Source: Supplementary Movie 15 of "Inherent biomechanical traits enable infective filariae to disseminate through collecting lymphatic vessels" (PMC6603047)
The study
The authors inject fluorescently labelled roundworms (infective larvae of the filaria Litomosoides sigmodontis, or nematodes isolated from soil) into the skin of anaesthetised mice and follow their behaviour in living tissue by fluorescence microscopy.

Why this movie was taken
It belongs to the soil-nematode part and serves as a check on the imaging itself, because excitation light can be harmful. Live nematodes were stained with the amine-reactive red dye TRITC, 30-50 were injected into the dorsal skin at the tip of a female BALB/c mouse ear, and they were viewed through intact, unstained skin with a fluorescence stereomicroscope. Red is the TRITC channel; vessels are not labelled. Imaging included pauses of about 5-10 min, and could resume at lower excitation power. Magnification differs between parts of the movie: scale bar 250 µm in the first frame, 100 µm in the last. A clock is printed at top left (0 s in the first frame, 48 s in the last); it may restart between parts, so total duration is uncertain.

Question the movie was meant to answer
How does a labelled nematode's movement in the skin behave during illumination and across imaging pauses?

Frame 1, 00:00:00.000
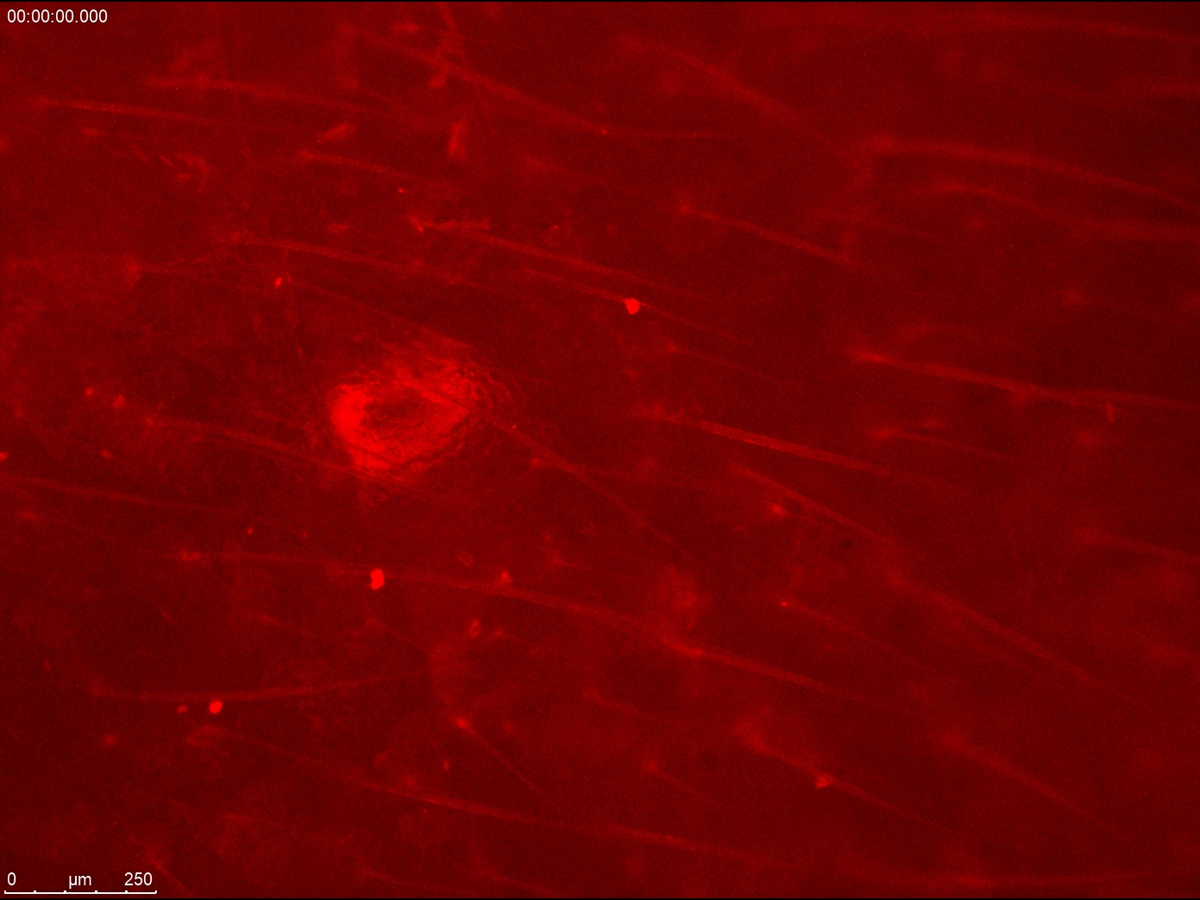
The system is a free-living soil nematode placed in a tissue it did not evolve to inhabit, the thin dermis of a living mouse ear. TRITC couples covalently to amines, so it probably marks mainly proteins of the worm's outer cuticle and reports body outline and posture rather than muscle activity. Nematodes normally move when longitudinal muscles on the dorsal and ventral sides contract in alternation against a pressurised body and elastic cuticle, sending bends along the body that push on the surroundings. In skin, the push must work against collagen and interstitial fluid.

The test is whether illumination itself alters that movement. Excitation could provoke avoidance, or injure the worm through heat or dye-generated oxygen radicals; pauses help show whether any change is reversible.

At the start, a labelled nematode probably lies coiled beneath the surface, as a diffuse ring of TRITC signal about 250 µm across with a darker centre. The ear skin above it carries roughly parallel hairs, visible probably through autofluorescence, and the fine ridges over and beside the ring look like skin-surface texture lit by the worm below. Scatter in the skin blurs the body, so two tangled worms, or dye left along the needle track, remain possible. The compact bright spots are too short to identify as worms. A single frame cannot show whether anything is moving.

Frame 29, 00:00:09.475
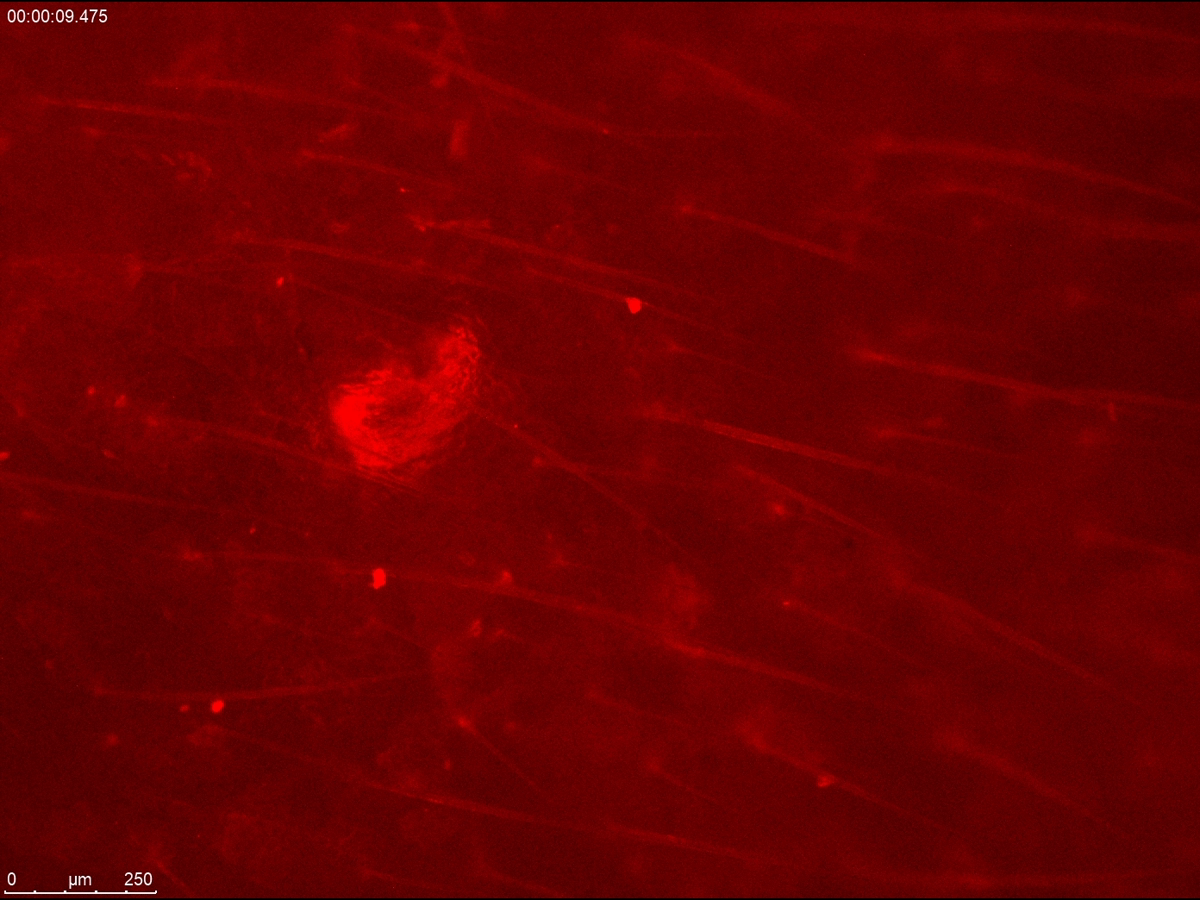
The labelled structure is a live, actively coiling nematode, probably one worm, though two tangled worms cannot be excluded. Its shape changes from moment to moment while neighbouring hairs and spots stay almost still, so neither breathing nor ear drift can explain it. The fine ridges also keep their place as the worm moves beneath them, which fits skin-surface texture lit from below.

The worm first stretches part of its body out of the ring and swings it to a new angle over nearly 2 s, then snaps it back within about 0.3 s. A second snap comes near 6 s: between two neighbouring frames the open C closes into a tight coil, the largest single movement of this interval. The coil then loosens more slowly, over about 3 s, into an open hook. Fast closing and slow opening suggest a sudden muscle contraction followed by gradual relaxation. The opposite side of the coil stays put throughout, so the body-wall muscles are bending the worm strongly without carrying it forward. Probably it lies in a small fluid pocket or loose tissue, where bends find little to push against.

About 9 s of excitation has not paralysed it. Whether light provokes this writhing cannot be judged without a dark comparison.

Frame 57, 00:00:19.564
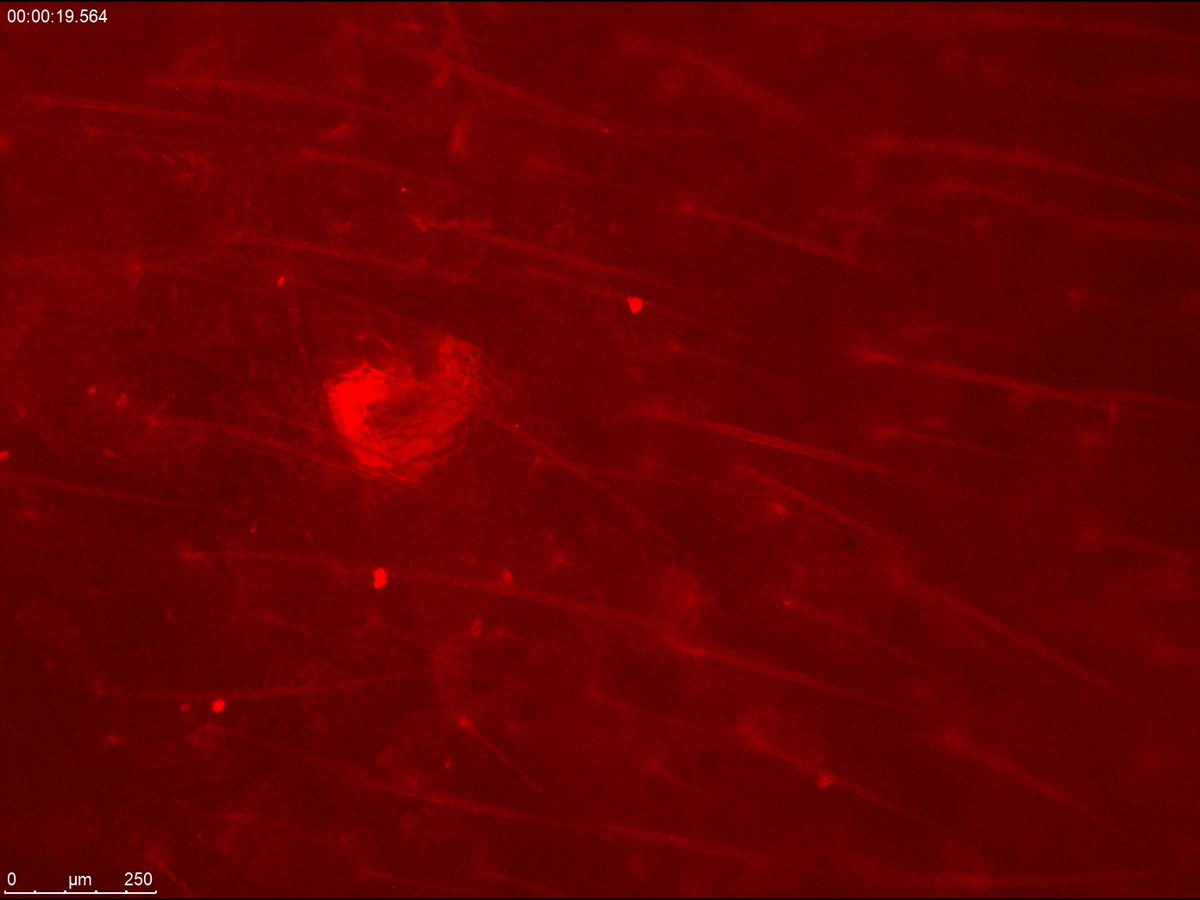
The nematode is still alive but stays in place, going through one more slow cycle of coiling and uncoiling. From the open hook it curls inward into a nearly closed ring by about 14 s, then relaxes into a broad C by 18-20 s, without moving relative to the neighbouring hairs. The bend deepens and eases but never visibly reverses, so muscles on one side of the body probably dominate, rather than the alternating dorsal and ventral waves that drive crawling. In C. elegans, deep one-sided bends serve to reorient the animal; here they may equally be a response to confinement or light.

The change looks gentler than the earlier swing, with shape shifting over several seconds and little reach beyond the coil. That could be early slowing from illumination, but one cycle cannot separate it from normal variation or tissue resistance. One arm of the C ends brightest, probably because the body overlaps itself or lies closer to the surface there.

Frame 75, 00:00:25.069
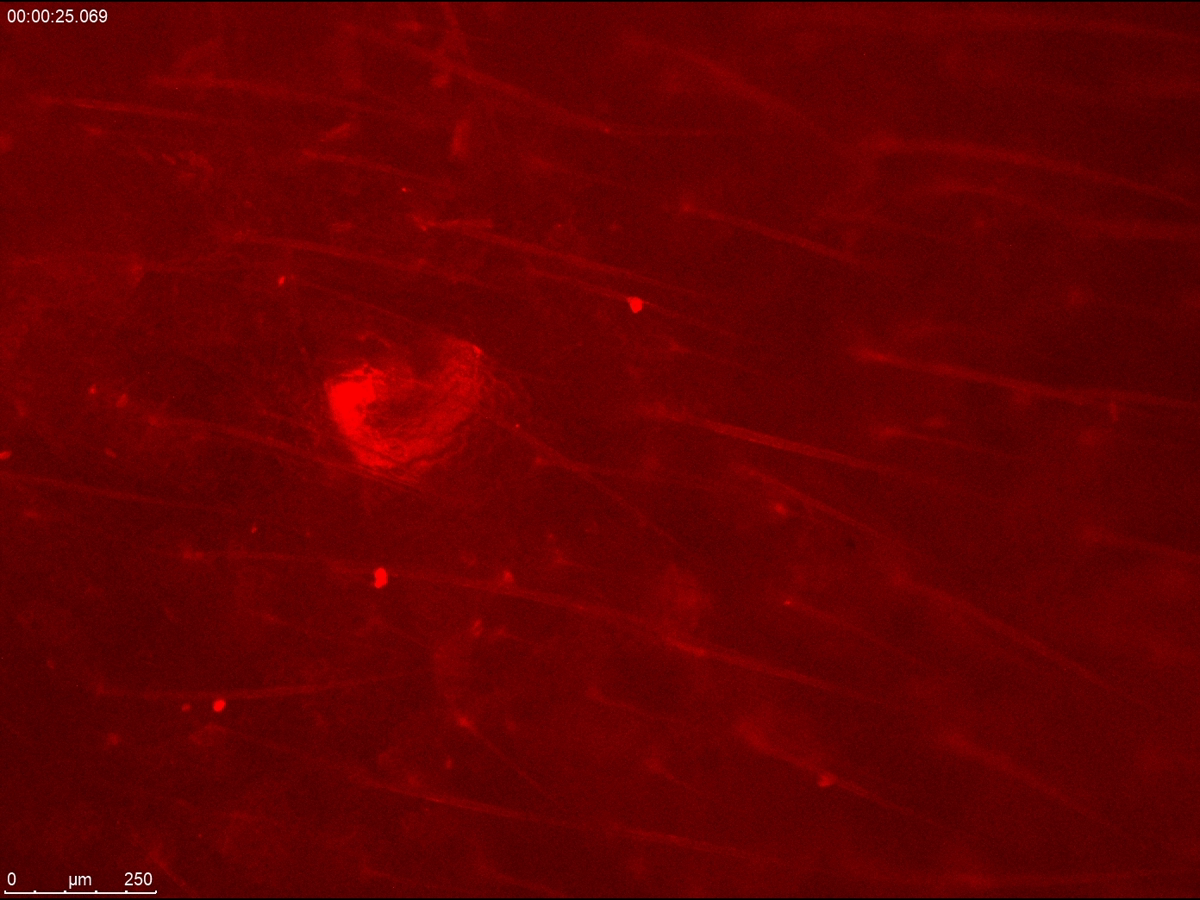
The nematode has almost stopped moving. From 19.6 to about 23 s it holds the same broad C, with no new cycle of coiling. Then a weak movement returns: over the last 2 s the outer edge of the fainter arm spreads slightly outward and a small bright point grows steadily at its tip. The skin spots and hairs stay equally sharp, so this is the worm rather than a change of focus, but it is far smaller than any earlier bend.

This strengthens the earlier hint of slowing under light: wide swings, then a gentle cycle, now near stillness. Light or heat acting through the dye may be impairing nerve or muscle, but fatigue, confinement or a spontaneous pause would look the same. In a companion movie of the same study, another labelled worm froze for about 2.5 s and then moved again while imaging continued, so a short arrest need not mean injury. The cuticle signal stays bright, so bleaching is not hiding movement.

A held bend does not show death. Internal pressure and the elastic cuticle tend to straighten a nematode, so sustained one-sided muscle tone or the surrounding tissue is probably keeping it curved. Recovery after a dark pause would be the telling test.

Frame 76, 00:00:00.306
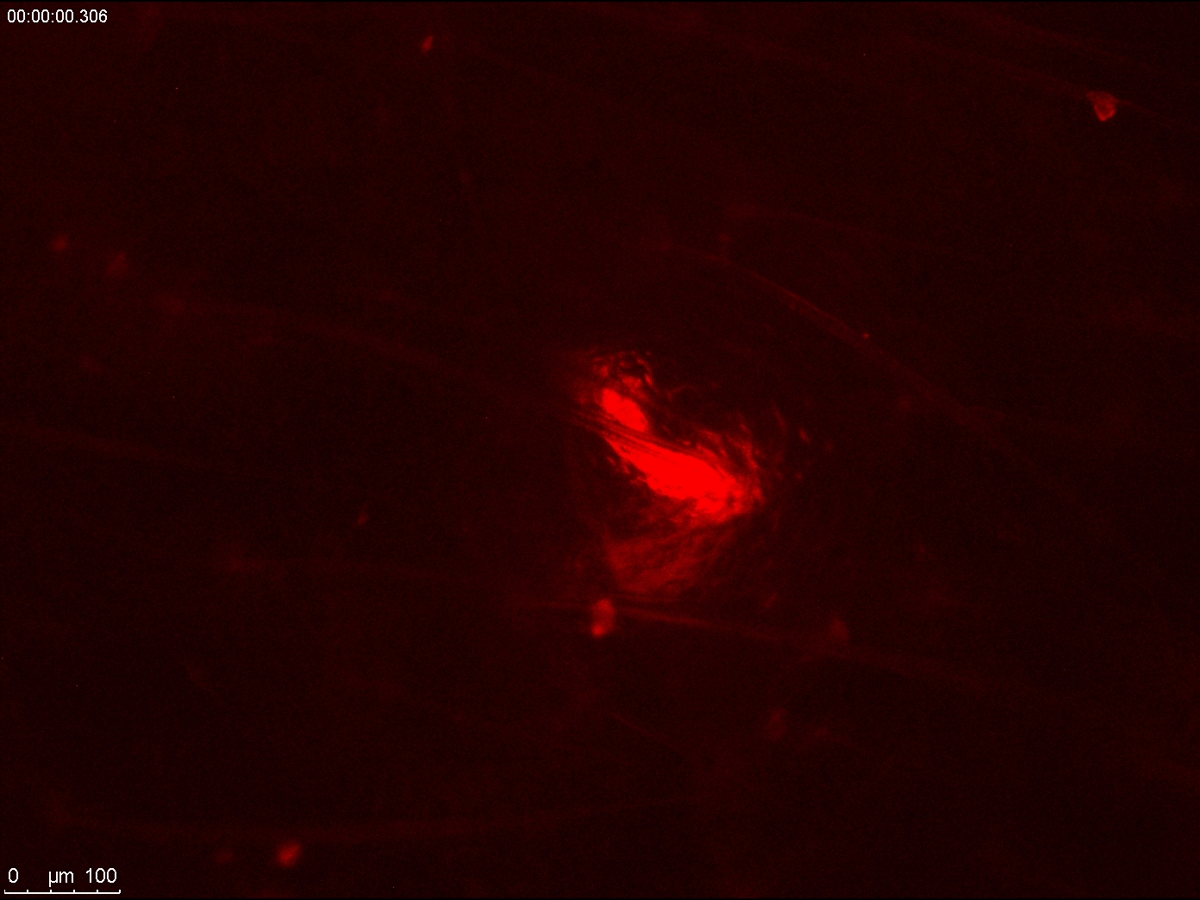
The nematode has changed both posture and position across the break, so if this is the same worm, the near-stillness before it was not death or lasting paralysis. The clock has restarted at roughly twice the magnification, but the bright skin spots and hairs keep the same arrangement, so this is the same patch of ear. Against those landmarks, most of the place where the coil lay is now dark, and the centre of the visible body lies roughly 150 µm away, close to a neighbouring hair and spot. About a quarter of the body still lies within the old outline, under the bundle of hairs that crossed the near edge of the coil. The worm may therefore have unrolled and refolded into adjoining tissue rather than travelled freely. Its broad C has become a sharp fold, with one bright limb and a fainter limb doubling back, probably deeper.

Holding a C and then refolding elsewhere requires working body-wall muscle, and the shift shows the worm can gain some purchase on the tissue. This favours a reversible slowing, perhaps relieved by darkness, although it could have moved just before the light went off. The dimmer background could reflect lower excitation, but the new magnification or exposure could dim it too. Whether the worm is moving now needs later frames.

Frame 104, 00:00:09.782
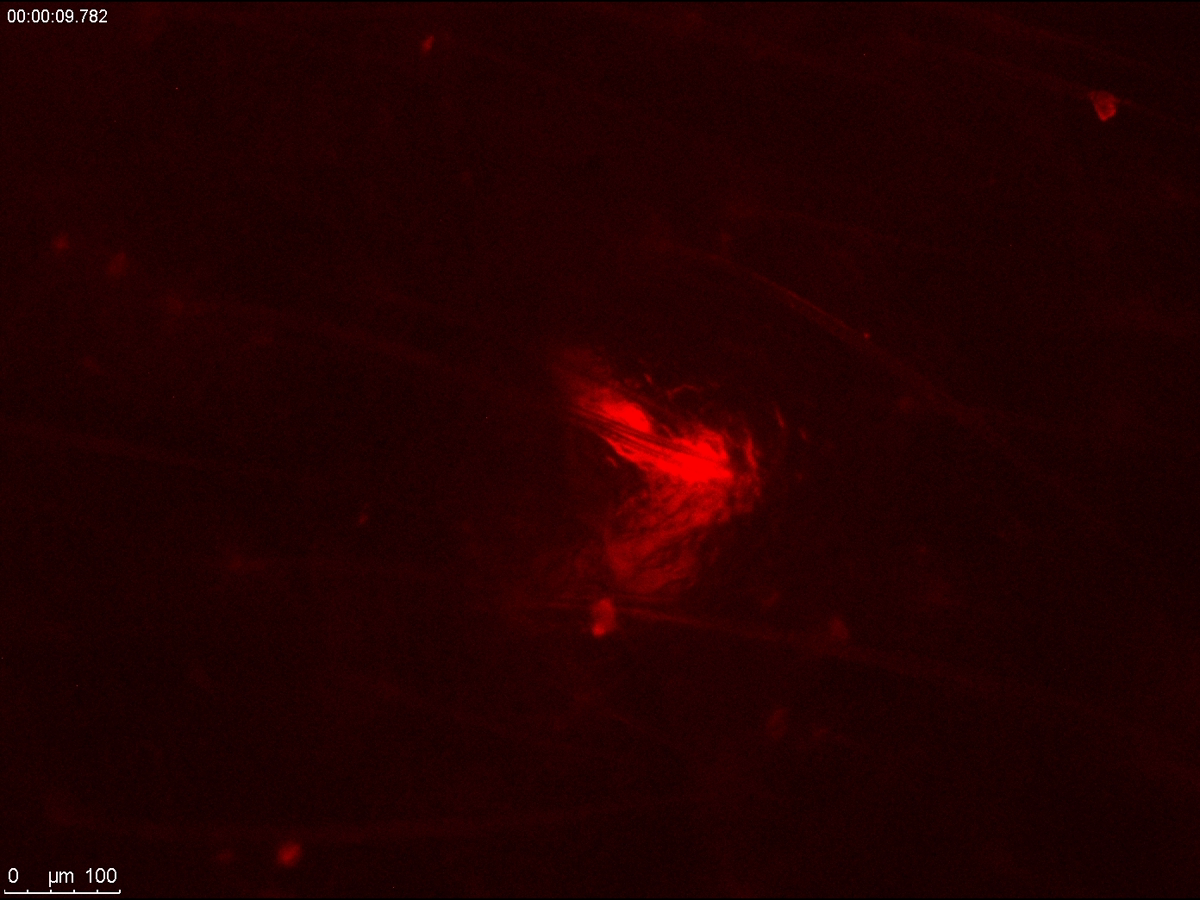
The nematode is moving again under light after the break, but only by flexing in place. Over the first 3-5 s its brighter limb swings toward a flatter angle and its end draws in. The limb holds roughly that pose until about 8 s, then partly swings back and reaches outward again by 9.8 s. The fold and fainter limb shift only slightly, and the neighbouring hair and skin spots stay still, so this is body-wall muscle at work rather than ear motion.

The bright limb also dims from about 2 s, so the hairs lying over it stand out as fixed dark streaks; the body itself is not breaking up. The skin spots keep their brightness, which argues against lower excitation. The limb has probably tilted or sunk deeper, although bleaching of the cuticle dye could contribute.

Active bending strengthens the case that the earlier stillness was reversible. The excursions, tens of micrometres, are smaller than the first wide swings, perhaps because tissue grips the folded body or recovery is incomplete. No forward crawling is visible.

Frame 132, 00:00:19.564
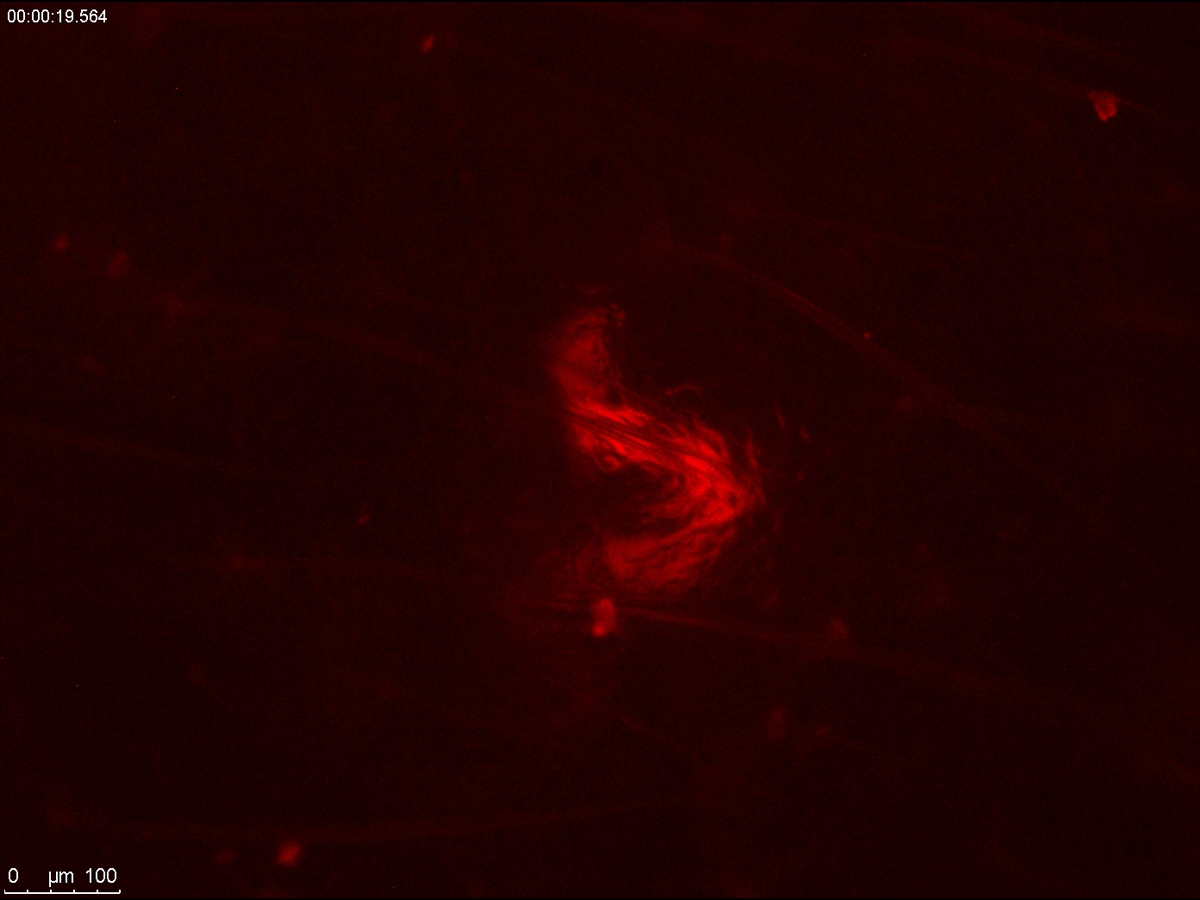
The nematode is still active after nearly 20 s of renewed light, and its body now bends in two opposite directions. From about 10 to 15 s the free end beyond the bright limb extends roughly 30 µm and turns outward, making the sharp fold a Z whose middle limb is the old bright one. It then reaches farther, to about 50 µm by 17.4 s, before drawing partly back. Opposing bends suggest that both dorsal and ventral muscles are working, unlike the one-sided coiling before the break, but no crawling follows. The extra visible length may be body rising from deeper tissue or sliding through the fold.

The main event comes from about 15 to 18.6 s: a strong TRITC patch starts near the free-end bend and moves along the middle limb to the fold, about 90 µm at roughly 30 µm/s, then fades. Nearby hairs and skin spots hold still. This is the largest movement since the break, and probably a bend or rise passing along the body, which lifts each segment toward the surface in turn. A briefer patch appears near the fold at about 11-12 s. Because the signal recovers between dim phases, bleaching cannot explain the earlier dimming. The worm stays beside the same hair, so the passing wave gains no ground, but this part shows no progressive paralysis so far.

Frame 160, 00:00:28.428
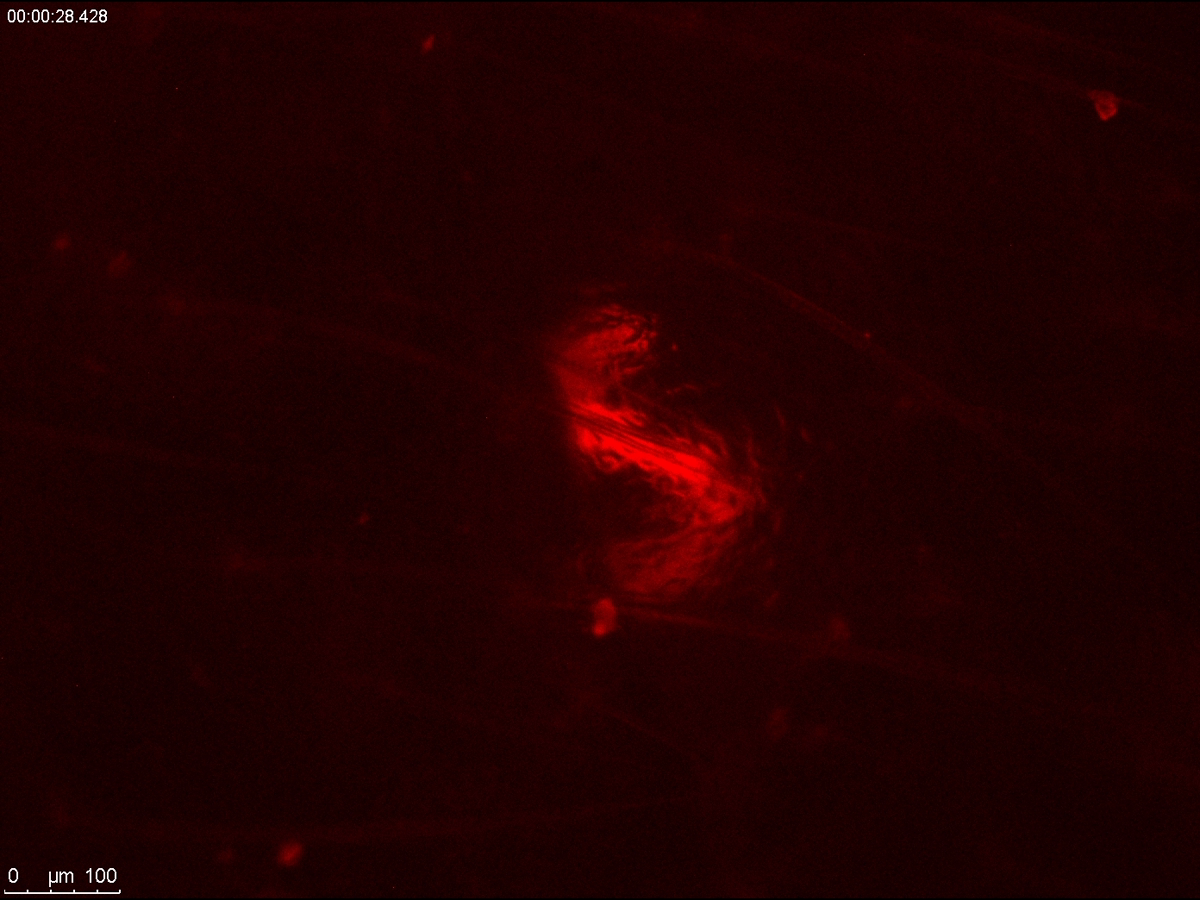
The nematode is now repeating a movement: its free end curls and uncurls while the rest of the Z stays anchored. The end bends over into a hook by about 21-22.6 s, straightens by 24-25.7 s, then hooks again by 28.4 s, one cycle in about 6-7 s. The limb nearest the skin spot also narrows and steepens as the end straightens, then broadens again, so muscle activity probably extends along much of the body. It resembles an undulation whose push is lost, because the main fold stays beside the same hair and skin spot.

A strong TRITC patch again passes along the middle limb toward the fold, at about 21-23 s and once more, less sharply, at about 24.5-27 s. Both passes cover roughly 70-80 µm at about 25-45 µm/s, in the same direction as the one before. A repeated, one-way passage fits bends travelling along the body and tilting it toward the surface, as in nematode undulation. In forward crawling bends travel from head to tail, so the free end may be the head, but no anatomy here confirms it, and cuticle label cannot show which muscles contract.

Before the break the worm was nearly still by 20-23 s; now it is rhythmic at 28 s. Illumination time alone therefore does not predict stopping, although lower excitation power could explain the difference.

